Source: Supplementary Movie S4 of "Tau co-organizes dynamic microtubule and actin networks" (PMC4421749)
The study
The authors mix purified proteins in a cell-free system and use TIRF microscopy, which images only a thin layer near the glass, to watch tubulin and actin polymerise at the same time. They test what tau, a neuronal microtubule-associated protein, does in this mixture.

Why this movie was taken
It gives close-up views of the condition with tau (recombinant human four-repeat tau). Microtubules are green (ATTO-488 tubulin, bovine brain) and actin filaments red (Alexa-568 actin, rabbit muscle). There are no cells. The methods give 5 µM tubulin, 0.4 µM actin and 0.7 µM tau for this condition, at 32 °C. Three panels show different detailed views: A (large, left), B (top right) and C (bottom right). The printed clock (min:s, from the start of the events) runs from 00:00 to 32:30, about 10 s per frame; that it applies equally to B and C is assumed. Scale bar 5 µm.

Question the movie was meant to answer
When microtubules and actin filaments grow together with tau present, how do the two polymers behave when they meet, if they interact at all?

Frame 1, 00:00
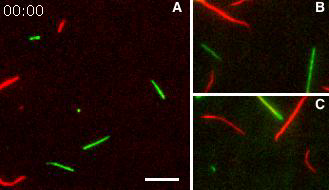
This is a cell-free mixture in which two cytoskeletal polymers assemble side by side. Tubulin dimers add to the ends of stiff, hollow microtubules, normally fastest at the plus end, and actin monomers add to thinner, more flexible filaments, mainly at the barbed end. Tau, unlabelled here, is known to bind along the microtubule lattice through its repeat region, favouring assembly and stability. Other work shows that the same region can also bind and bundle actin, so tau could link the two polymers. The experiment asks whether they ignore each other, obstruct each other or become coupled when they meet.

At the start, both polymers have already formed, but most are still apart. In panel A the microtubules are straight and at most about 4 µm long, with wide gaps between them and the nearest actin. Some actin filaments curve, as their flexibility predicts, while the thicker, brighter, straighter ones are probably small bundles, perhaps held together by tau. Panel C has the exception: one microtubule carries actin signal along part of its length, suggesting an association already made, and its tip lies close to an actin bundle. A single frame cannot distinguish binding from chance overlap, nor show which ends are growing.

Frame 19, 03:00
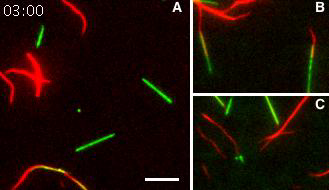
Microtubules and actin are no longer independent: they are becoming physically coupled. In panel A, a flexible actin bundle met one end of the lower microtubule by 01:00, and the overlap lengthened slowly until 02:00. Within the next 30 s, actin spanned the microtubule and projected beyond it, an advance of several micrometres. At 0.4 µM actin, elongation should be only about 0.5 µm/min, so a preformed filament was probably captured; a loose one nearby vanished then. In B, actin also lies along parts of two microtubules. Overlap that persists and lengthens argues against chance crossing and fits tau bridging the lattices, though tau is not seen.

Contact is not always productive: in C, the microtubule tip stays close to the actin bundle without joining it. Meanwhile, uncoupled microtubules in A grow, two gaining about 2 µm each, so tubulin assembly does not require actin. Actin bundles also meet one another, forming a crossed cluster by 03:00, too abruptly for growth alone.

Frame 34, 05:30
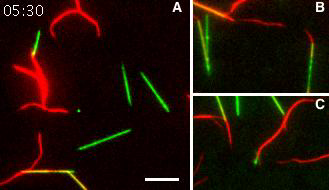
Coupling is spreading, and shared tracks now grow as composites. In A, the actin-bound microtubule lengthens at both ends and becomes straight. Its tip runs past the point where actin bends away, so the stiffer polymer sets the shape while the tip keeps adding tubulin. Tubulin signal also fills the diagonal actin segment up to this bend by about 03:50, consistent with a second microtubule extending along actin. In B, tubulin signal likewise comes to line the upper actin bundle, now straighter.

Actin bundles zipper too: the crossed cluster in A closes towards parallel, fitting tau cross-linking, which cannot be seen directly. The nearby short microtubule swings freely after a near-touch, then overlaps the cluster at one end at 05:30; one frame cannot show whether this holds.

In C, actin gains tubulin in two ways. The microtubule tip first judged not to have joined now stays at the flexing bundle, suggesting attachment. A short tubulin fragment that had been tumbling freely beside the bundle's loose end touches that end at 05:30. If it is a microtubule seed and it stays, actin would carry a site from which tubulin can polymerise along the bundle. Free microtubules still gain roughly 0.7 µm/min.

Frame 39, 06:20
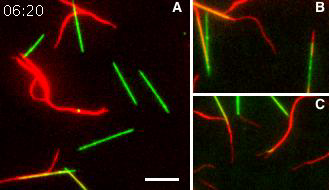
Tau-containing composites now form mostly by capture and zippering of ready-made polymers, with slower end growth in the background. In A, the free actin branch folds progressively onto the lower microtubule: its junction travels about 2.5 µm along the lattice while the free part shortens and the neighbouring actin straightens. This is the steady lateral closure expected if weak cross-links, probably tau, add up one after another. In B, actin signal on the left microtubule rises abruptly at about 06:10, fitting capture of a filament.

The short microtubule in A stays attached by one end while swivelling, so that contact holds and acts as a hinge. C's microtubule tip also stays with its flexing bundle.

A microtubule about 7 µm long appears across the forked actin within 10 s, so it landed rather than grew; binding is possible but unproven. The actin cluster closes a side loop, and its tail advances about 6 µm in 30 s, implying sliding or filament recruitment rather than monomer addition.

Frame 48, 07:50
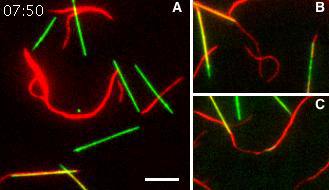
Separate assemblies are now being linked into a network, with flexible actin searching for partners. In A, the thick bundle's free tail sweeps back and forth until it meets a free microtubule at about 07:20. It is still in contact at 07:50, though the contact point shifts, so it may not yet be firmly bound. In C, the thin actin tail of one composite meets the opposite bundle by 07:40, bridging two microtubule-bearing assemblies. In B, a bare microtubule closes onto its actin-coated neighbour between 07:20 and 07:40, consistent with tau-mediated zippering.

Not every contact lasts: the short microtubule in A leaves its actin cluster from about 06:50, so the hinge I described was temporary, as expected for few, weak cross-links. The tubulin speck stays put when the actin bundle moves off it, showing that overlap alone is not binding. The microtubule across the forked actin persists, favouring attachment. Free microtubules still add about 0.8–1.1 µm/min.

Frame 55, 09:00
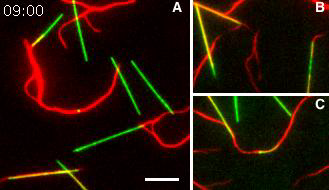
Microtubule ends are becoming attachment points that pull flexible actin into the network. In A, the short microtubule that had left its actin cluster is recaptured at its lower end from 08:00. The actin overlap then spreads to about 2 µm while the microtubule swings around this contact. That is too fast for actin growth alone and fits sideways recruitment of filaments, probably by tau.

The long lower microtubule, still adding roughly 0.5 µm/min, contacts a wandering actin bundle at 08:10 and holds it; from about 08:30 actin signal covers the tip itself and begins to extend back along the lattice. By 09:00 that bundle also meets the tip of the neighbouring microtubule, and a second bundle, arriving in about 20 s, has merged into a loop. The thick bundle's tail, by contrast, touches its microtubule only intermittently: it comes off at 08:10–08:20, returns, and never zippers, so this bond is still weak.

In C, the thin actin bridge thickens, and the tubulin fragment held by the bundle lengthens to about 3.5 µm along the bundle's curve. This suggests that a thick bundle can guide or bend a short microtubule, qualifying my view that the microtubule sets the shape. In B, thin actin tails pair up, but by 09:00 the link to the composite looks broken, or has left the imaged layer.

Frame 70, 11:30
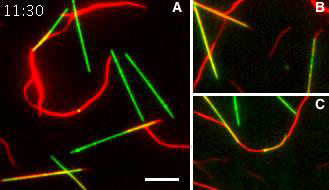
Microtubules now serve as tracks along which actin lengthens, turning end contacts into long lateral overlaps, while weaker contacts fail. In A, the lower microtubule grows onward into the forked actin while the edge of the actin signal moves the other way, back along the lattice, by 2–2.5 µm since 09:00. The two advances together give about 5 µm of overlap by 11:30. The actin edge moves steadily at about 0.8 µm/min, without a jump. That is somewhat above the 0.5 µm/min expected for monomer addition, so it fits actin polymerising along the microtubule, helped perhaps by sliding or zippering. From 10:50 the upper arm also leaves the neighbouring tip and aligns with the microtubule, so many lateral bridges, probably tau, outcompete one end contact.

The short microtubule gains about 1.5 µm and its overlap lengthens. A wandering branch of the upper actin bundle misses it repeatedly, then lies along it at 11:30, linking two actin assemblies through one microtubule. The thick bundle's tail lets go by 09:40, crosses the microtubule again for a moment near 11:20 and is off it at 11:30, still without a lasting bond.

In C, both composite tubulin segments extend along the actin bundle, one still curved, supporting guidance by actin. In B, the composite's thin tail reappears repeatedly, so its earlier loss was probably movement out of the imaged layer.

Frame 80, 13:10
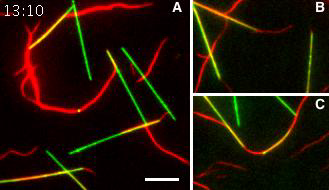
End contacts are maturing into side-by-side bonds, so microtubules in A are being built into one network. The thick bundle's tail, which repeatedly missed or lost its partner, touches that microtubule just below its tip at 11:50. By 12:00 it has begun folding onto the lattice, and the overlap of nearly 3 µm at 13:10 has held for over a minute. Growth could not supply this so quickly; capture followed by zippering fits, probably through many weak tau bridges.

The short microtubule grows by about 1 µm while the wandering actin branch closes onto it. Between 12:20 and 12:40 the last free stretch joins, leaving actin along its whole length. Loose filaments still fray from the left bundle, so its cross-linking remains incomplete.

In C, tubulin continues extending along actin from both sides, shortening the bare actin between them. Bending now concentrates in this gap, suggesting that the microtubules stiffen the arms while actin acts as the hinge. B's composite also lengthens, with a thin, mobile actin tail at its tip.

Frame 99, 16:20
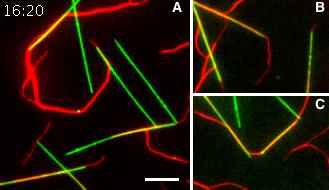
Growing microtubules now reshape the network, turning curved actin into straight struts joined at sharp bends. In C, the tubulin segment that had followed the actin curve straightens steadily as it lengthens: its bending radius rises from about 10 µm at 13:10 to about 30 µm at 14:50, and it is straight by 15:40. Actin's hold on its shape was therefore temporary. Tubulin has extended into the bare gap from both sides, roughly halving it, and one tip now projects slightly past the actin bend, as expected of a stiff polymer that cannot follow a tight turn. In B, the composite lengthens straight while about 5 µm of flexible actin hangs from its tip and kinks there.

In A, the lower composite gains nearly 3 µm, extending along its thin actin tail until its tip meets the neighbouring microtubule's end at 16:20; whether they bind is unclear. Its actin edge creeps a further 1–1.5 µm towards the bare end, at about 0.4 µm/min, close to the rate of monomer addition. The other oblique microtubule's end shifts along this composite, away from the departing actin branch, so that junction is adjustable. Frayed filaments of the left bundle close onto its microtubule by 16:20, probably through added tau bridges. The loose actin bundle that crossed the free microtubule drifts away by 13:40, so crossing did not ensure capture.

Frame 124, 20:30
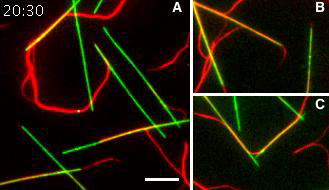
Growing microtubules now cross whatever they meet at steep angles, or pull flexible actin into line with themselves. B shows the second most clearly. As the composite's tip advances about 2.7 µm straight ahead, its curled actin tail shortens by nearly the same amount, from about 5 to 2–2.5 µm. The tail is therefore probably being laid onto the new lattice as fast as tubulin is added, through bridges that are presumably tau.

In A, the microtubule approaching the thick actin bundle touches it near 18:20 and extends past it without stopping, turning or zippering. The two oblique microtubules likewise grow across the lower composite, one by about 2 µm, so the junction left unclear at 16:20 is no barrier to growth. In C, the left tip leaves actin at the bend and projects almost 2 µm as bare microtubule. Stiffness probably prevents it from following so sharp a turn, even with tau bridges behind it.

Actin bends to comply in A too: the composite's thin tail curls back onto the neighbouring microtubule by 18:20, and overlap there persists, linking the two. Along the composite, actin also advances about 2 µm further towards the bare end, roughly 0.5 µm/min. That is slow enough for monomer addition guided by the microtubule, although sliding remains possible.

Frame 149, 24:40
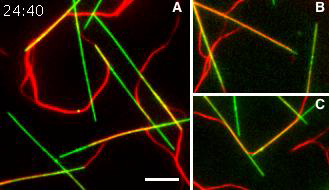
Actin bundles now tie the growing microtubules into a connected mesh. In A, a thick bundle below the right oblique microtubule meets its tip at 21:30, and one frame later, at 21:40, strong actin overlap covers nearly 4 µm of lattice. This is far too fast for monomer addition and fits capture and zippering, probably through tau. That tip was already nearly stationary, so capture need not have stopped its growth. The opposite end gains about 2.5 µm and reaches the upper bundle, although binding there is unproven.

The thin actin tail on the left oblique microtubule's upper end reaches the free microtubule beside it from 23:40, and actin signal on that lattice above the contact then roughly doubles, giving a lasting link. A wandering bundle crosses the right oblique microtubule by 23:20, then folds partly onto its neighbour by 24:40. The lower-left composite's tail reaches the middle composite by 24:00 and stays. Actin keeps advancing along that middle composite at roughly 0.4 µm/min, strengthening the case for guided polymerisation.

In B, the growing tip finishes straightening its actin: the tail shrinks to almost nothing by 23:10 as actin comes to lie along the lattice. Tubulin then outruns actin, leaving a short bare tip by 24:40. In C, tubulin outgrows actin at the upper bend too.

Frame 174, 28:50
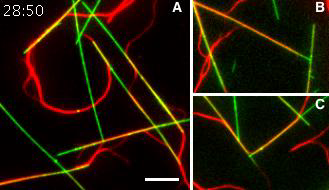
Growth and loss now run side by side: one microtubule undergoes catastrophe and rescue while actin keeps reinforcing the others. In C, the bare extension beyond the actin bend reaches about 4.6 µm by 26:30, then shortens from its end over successive frames, at about 7 µm/min, until almost nothing is left at 27:10. A progressive retreat means depolymerisation; breakage would remove the piece in one step. Loss stops at the bend, where actin overlap begins, and by 28:50 tubulin has regrown about 1–1.5 µm. A thin, mainly actin strand lies beyond the tip. Local stabilisation, perhaps by dense tau bridges, would explain why rescue occurs there, but one event cannot prove this.

In A, the wandering actin folds along the left oblique microtubule by 26:40, giving extensive overlap. A thick actin bundle appears beside the lower-left composite's tip at 26:50, moves about, joins it by 28:10 and strengthens its link to the middle composite; this is capture, not growth. Actin also continues along that composite at roughly 0.5–0.6 µm/min while its bare tip barely advances.

Free growth persists: the microtubule that crossed the thick bundle adds about 3 µm and reaches the middle composite. B's composite tip likewise meets its neighbour by 27:50; binding is unproven.

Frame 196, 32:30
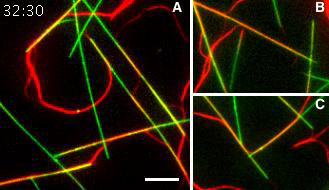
The network keeps strengthening while its microtubules stay dynamic. In C, the rescued microtubule keeps regrowing from the actin bend, gaining a further 2.5–3 µm at about 0.7 µm/min to stand roughly 4 µm past it (if the scale bar applies). It thus nearly recovers the length lost. Tau bridges may have protected the site where shrinkage stopped, but one event cannot prove it.

In A, the wandering actin zips about 2.5 µm further along the right oblique microtubule, mostly between 29:30 and 30:40, then stalls. A thin strand still ties it to its neighbour while the free tail sweeps. Actin also advances nearly to the middle composite's tip. At 30:30, tubulin and actin signals brighten together, within one or two frames, along about 3 µm of the lower-left composite up to its bend. That is too abrupt for polymerisation, so a further microtubule was probably captured there, or the strand settled closer to the glass. The free microtubule crosses the middle composite by about 2.5 µm without turning.

In B, a faint microtubule lengthens, probably partly by settling into the imaged layer, and its upper end gains actin by 30:40.

Overall, shallow contacts favour zippering and co-alignment, steep ones mostly crossing. Tau is the likely linker, but this movie lacks a tau-free comparison.

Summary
Tubulin and actin assemble into separate polymers, which become linked where their sides can align. At 00:00 most are apart. By 03:00 actin bundles have been captured on microtubules faster than monomer addition allows, and by 06:20 a free actin branch is zippering along a lattice, as expected if many weak cross-links, probably tau, form in sequence. Early contacts are reversible: a short microtubule in A leaves its actin cluster near 06:50 and is recaptured from 08:00. By 13:10 end contacts have matured into overlaps several micrometres long.

Both polymers also grow along each other. In A, from about 09:00, actin advances steadily along the lower (later middle) microtubule until it nears the far tip at the end. In C, a tubulin fragment reaches the end of an actin bundle at 05:30 and is retained, then lengthens along it, first curved, then straight by 15:40. In B, a growing tip draws about 5 µm of curled actin tail into line between 16:20 and 23:10. Steep encounters end in crossing (18:20–20:30), and by 24:40 actin bundles tie the microtubules into a mesh. A bare extension in C depolymerises from 26:30 to 27:10 and regrows by 32:30, so the linked network remains dynamic.

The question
The polymers do interact, and each can guide the other. Where they meet side by side or at shallow angles, they zipper, align and then extend along each other, forming straight composites that persist for many minutes. Microtubules act as tracks for actin (A, 09:00–32:30), a growing microtubule tip straightens actin (B, 16:20–23:10), and an actin bundle guides tubulin growth until the lengthening microtubule straightens it (C, 05:30–15:40). Steep encounters mostly end in crossing, and some contacts fail.

The movie shows clearly how they behave, but not by itself what causes it, because tau is unlabelled and these panels include no tau-free control. The paper's companion movies help. Without tau, microtubules and actin show little lasting alignment; with fascin, actin bundles but mostly crosses microtubules. With 3R- or 2R-tau they co-align, and with 1R- or 0R-tau they mostly do not. Tau cross-linking through its repeats is therefore well supported, and fits multivalent tau binding to both polymers (PMC5719408).

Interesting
1. Microtubule shrinkage in C stops where actin overlap begins, and regrowth starts there (26:30–32:30). Tau-actin bridges may locally promote rescue, as vimentin filaments do by binding microtubules (PMC8213705). Confidence is moderate for depolymerisation, which was gradual, but low for the cause: it is one event. Test: map many rescue sites against actin overlap, with labelled tau and with a tau that binds microtubules but not actin.

2. Actin advances along A's middle composite from about 09:00 to 31:00 at roughly 0.45 µm/min on average (0.8 at first and at the end, 0.4–0.6 between), near the rate expected for monomer addition. It moves towards the slower-growing, probably minus, end of the microtubule, so actin need not follow the tubulin tip. Intensity features behind the actin edge stay in place, which favours a growing barbed end over sliding, although tubulin bleed-through could mimic this. Confidence is moderate. Test: speckle-label the actin or cap its barbed ends.

3. In C, a tubulin segment about 4 µm long follows actin at a bending radius near 3 µm (09:00–11:30); at about 7 µm long it is straight (15:40), with bending left to the bare actin. Control of shape may pass from actin to the microtubule as it lengthens. Confidence is high for the change, low for the cause. Test: relate curvature to microtubule length and actin bundle thickness.

